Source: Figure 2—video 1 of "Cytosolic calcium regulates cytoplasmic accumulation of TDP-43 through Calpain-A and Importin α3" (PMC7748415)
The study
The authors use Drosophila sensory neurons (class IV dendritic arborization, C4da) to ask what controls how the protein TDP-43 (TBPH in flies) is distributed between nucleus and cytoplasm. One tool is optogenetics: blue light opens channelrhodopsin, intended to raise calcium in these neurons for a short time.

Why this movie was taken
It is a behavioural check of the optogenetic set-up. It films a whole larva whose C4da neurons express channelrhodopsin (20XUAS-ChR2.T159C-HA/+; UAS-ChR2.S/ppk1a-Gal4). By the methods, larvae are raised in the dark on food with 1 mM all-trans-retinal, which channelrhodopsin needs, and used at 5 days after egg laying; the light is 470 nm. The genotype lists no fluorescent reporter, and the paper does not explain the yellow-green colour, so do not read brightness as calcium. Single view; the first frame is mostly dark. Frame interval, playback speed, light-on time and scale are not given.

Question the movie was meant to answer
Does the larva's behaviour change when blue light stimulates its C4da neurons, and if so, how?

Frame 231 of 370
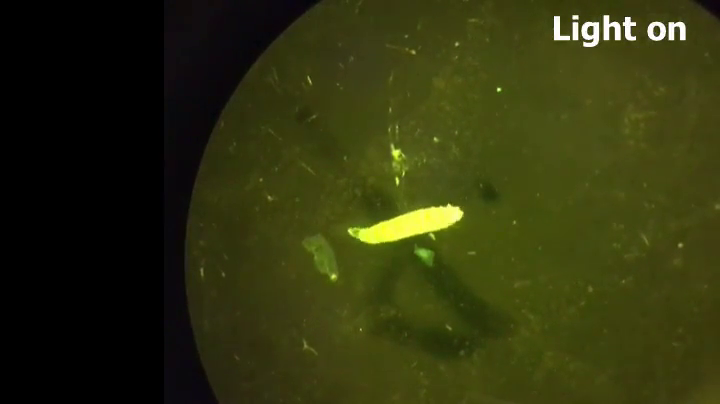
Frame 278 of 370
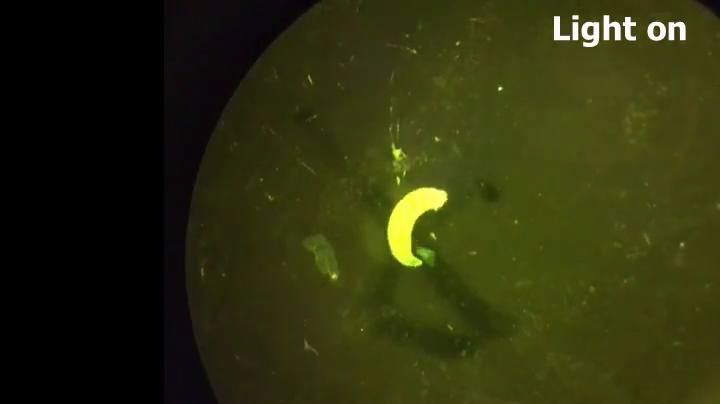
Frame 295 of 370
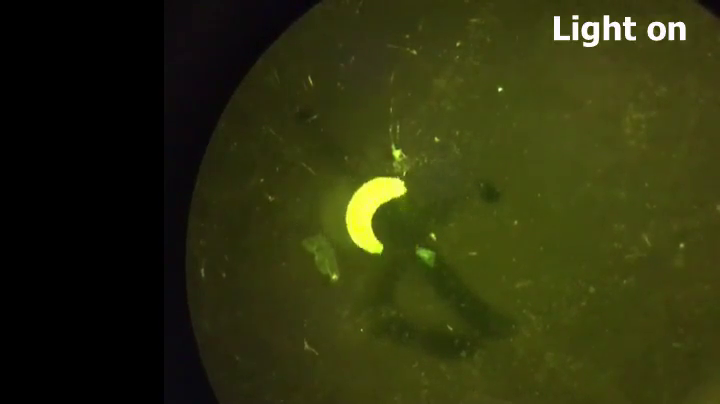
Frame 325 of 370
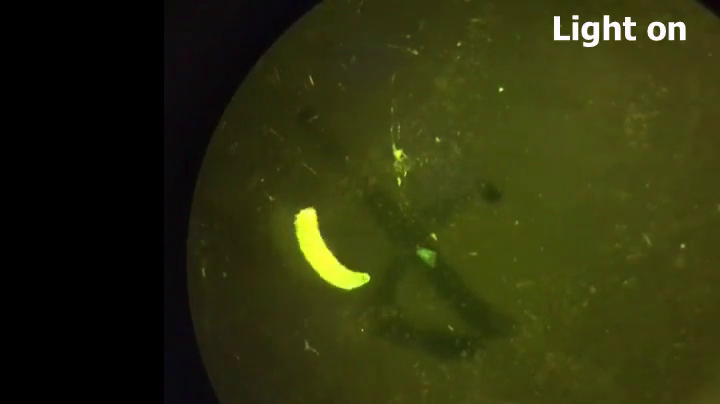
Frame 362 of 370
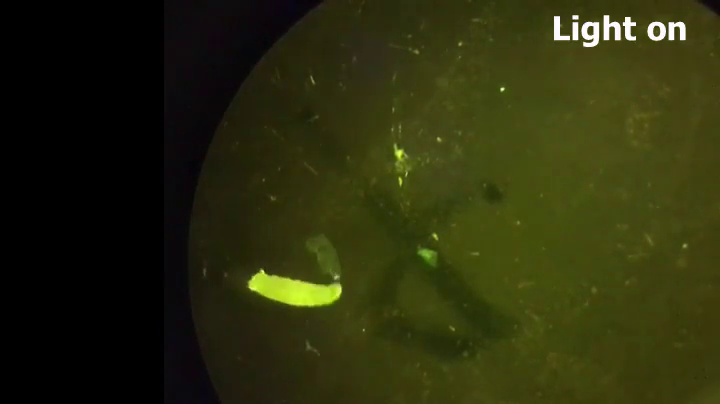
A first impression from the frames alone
Heading reverses by roughly half a turn, with the tail sweeping around a head that ends near where it began. At 231 the tapered tip points toward the pale debris fragment and the tail lies on the far side of it. By 348 the body is again nearly straight but points almost the opposite way (sequence 254, 275, 306, 317, 338, 348). I estimate that the head ends about half a body length from its 231 position, while the tail has travelled about two body lengths. The turn goes toward the concave side of the repeated bends. The notes record a pivot only after 325 and do not record the full reversal. Inference: repeated one-sided bending with an anchored head could ratchet the body round. Much of the sideways travel I offered as rolling could then be yaw about the head, which weakens the summary's estimate of about two turns.

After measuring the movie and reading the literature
Rolling larva swings its tail halfway around
In one stretch of one movie, a fly larva whose pain-sensing nerve cells were driven with blue light turned to face almost the opposite way while it curled and moved sideways, its tail sweeping a wide arc while its head wandered but ended about half a body length from where it began.

This is one reversal in one larva, with no unlit or retinal-free control and no second behavioural movie. Whether light causes the turn, and what moves the tail, is therefore untested.

What is seen is clear. Driving class IV neurons normally makes a larva curl into a C, roll sideways and crawl away. Between frames 231 and 348 this larva also changes heading by 157-163 degrees toward its left. The narrow tip with dark mouthparts is followed throughout, so the ends were not swapped. The head finishes about half a body length from its start, the tail almost two. The turn starts near frame 245, not 325.

The explanation offered is only partly supported. The head is no anchor: it travels 331 pixels and strays over half a body length. It is merely the least-spread part of the body, an effective pivot. The ratchet idea has mixed support. Nine of eleven bends turn the larva toward the concave side, but only seven of eleven at a stricter threshold, no longer distinguishable from chance. Before frame 245 the straighter gaps between bends turn the animal back or not at all; after 263 they add to the turn. I first took frames 140-200 as a counter-example; checking showed that turn falls in a nearly straight gap, and I withdraw it.

The reader's warning about rolling is right in one respect. Swinging about the head could supply about four fifths of the centroid's summed sideways travel here, so turns should not be counted from it. But swinging has not replaced rolling: faint surface marks drift the same way as sideways motion in 21 of 25 time bins, and this survives correction for outline jitter; around 285-300 they cross from the inner to the outer side of the curve. The drift is far smaller than the travel, agreement per bend falls to 7 of 11 at the stricter threshold, and two stretches show almost none. Clipping and compression prevent counting full turns. Drift also correlates with tail travel and yaw, so roll and tail swing are not cleanly separated.

My reading, about 75% likely, is ordinary bending and rolling in which the tail moved sideways more than the head. Grip, slip or muscle timing could be responsible.

The paper presents the movie only as rolling; Figures 2, 2-S1, 3 and 7 and the reporting form add nothing on heading. The nearest paper opened, PMC3808285, already describes turning, writhing of either end and rolling. What remains is the size of one measured turn; the main kinematics paper (Cooney 2023) was not read. The last five frames repeat 304-308 and should be ignored.

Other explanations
1) Ratchet: one-sided bends with better-held head. For: 9 of 11 bouts yaw to the concave side at low thresholds; tail outruns head in 8 of 11. Against: not significant at 60-80 deg; bouts 48-78, 164-170 (-10) and 233-241 go against one or both rules; gaps between bouts undo it before 245 (-15, -4, -31, 0, -13, -12, -13 deg) and add to it only after 263 (+15, +18, +34); the head travels 331 px. I previously used frames 140-200 (yaw -32) as a counter-example: that is withdrawn, because almost all of it falls in the nearly straight gap 143-164 (-31 deg, mean bend +7). About 40% as a contributor, overlapping with the best reading. 2) Writhing with no roll. For: little mark drift in 325-348 (+1.2 px) and 262-275 (-1.0 px), and drift is far smaller than sideways travel everywhere. Against: drift in 245-262 (-6.8) and 290-303 (-5.2 px), and 21 of 25 bins agree in sign. Clipping (red, green 253-255) and compression prevent counting turns. About 15%. 3) Cone-like rolling of a tapered body: the head/tail width ratio (about 0.6-0.9) is too mild for a travel ratio of 0.11. About 10%. 4) Directed turn away from light or edge: no control, cannot be tested; 10%. 5) Camera rotation, splice or end swap in 231-348: excluded by stable background, no repeats and continuous tracking; <2%.

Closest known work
Nearest opened: PMC3808285 (passages): wasp-attacked larvae turn, writhe (anterior or posterior swung back and forth) and roll. Same: posterior swinging, turning and rolling as one repertoire. Different: no heading change or pivot measured in the passages read. PMC5869015 (passages): class IV activation gives bend-only, rolling and bend-crawl mixtures; no yaw in passages read. PMC13615696 (passages): roll direction is set by order of muscle activation irrespective of initial C-bend orientation; no yaw in passages read. PMC11357356 (passages): rolling defined as rotation in a C-shape with movement perpendicular to the body axis. PMC3748116 (passages): bend, roll, then escape crawl; random roll side. Abstract/opening only: PMC3156121, reorientation by head sweeps; PMC9958210, loose tail on slippery surfaces. Cooney et al. 2023 (PNAS), the main rolling kinematics paper, was not found and not read. Left as new, at most: the size of one measured heading change with a head-side pivot during such a bout.

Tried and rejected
Literal head anchor: rejected (head path 331 px, 66 px excursion). Bend-side rule for yaw: 9 of 11 bouts at 25-40 deg, lost at 60 deg (7 of 11) and 80 deg (8 of 12), so kept only as suggestive. My own counter-example from 140-200: withdrawn. Drift as an outline-jitter artefact: r falls only from 0.75 to 0.69 after correction. Per bout, drift and lateral sign agree in 10 of 11 at 40 deg, 7 of 11 at 60 and 7 of 12 at 80. Surface drift also correlates with yaw (r about -0.5 to -0.6) and tail travel (0.57-0.68), weakly with the head (0.21-0.35), so roll and tail swing are not statistically separated. Counting full rolls: failed, marks clipped and compressed. Final reversal at 366-370: repeat of 304-308. Literature searches gave no direct report. A check was a failed script.

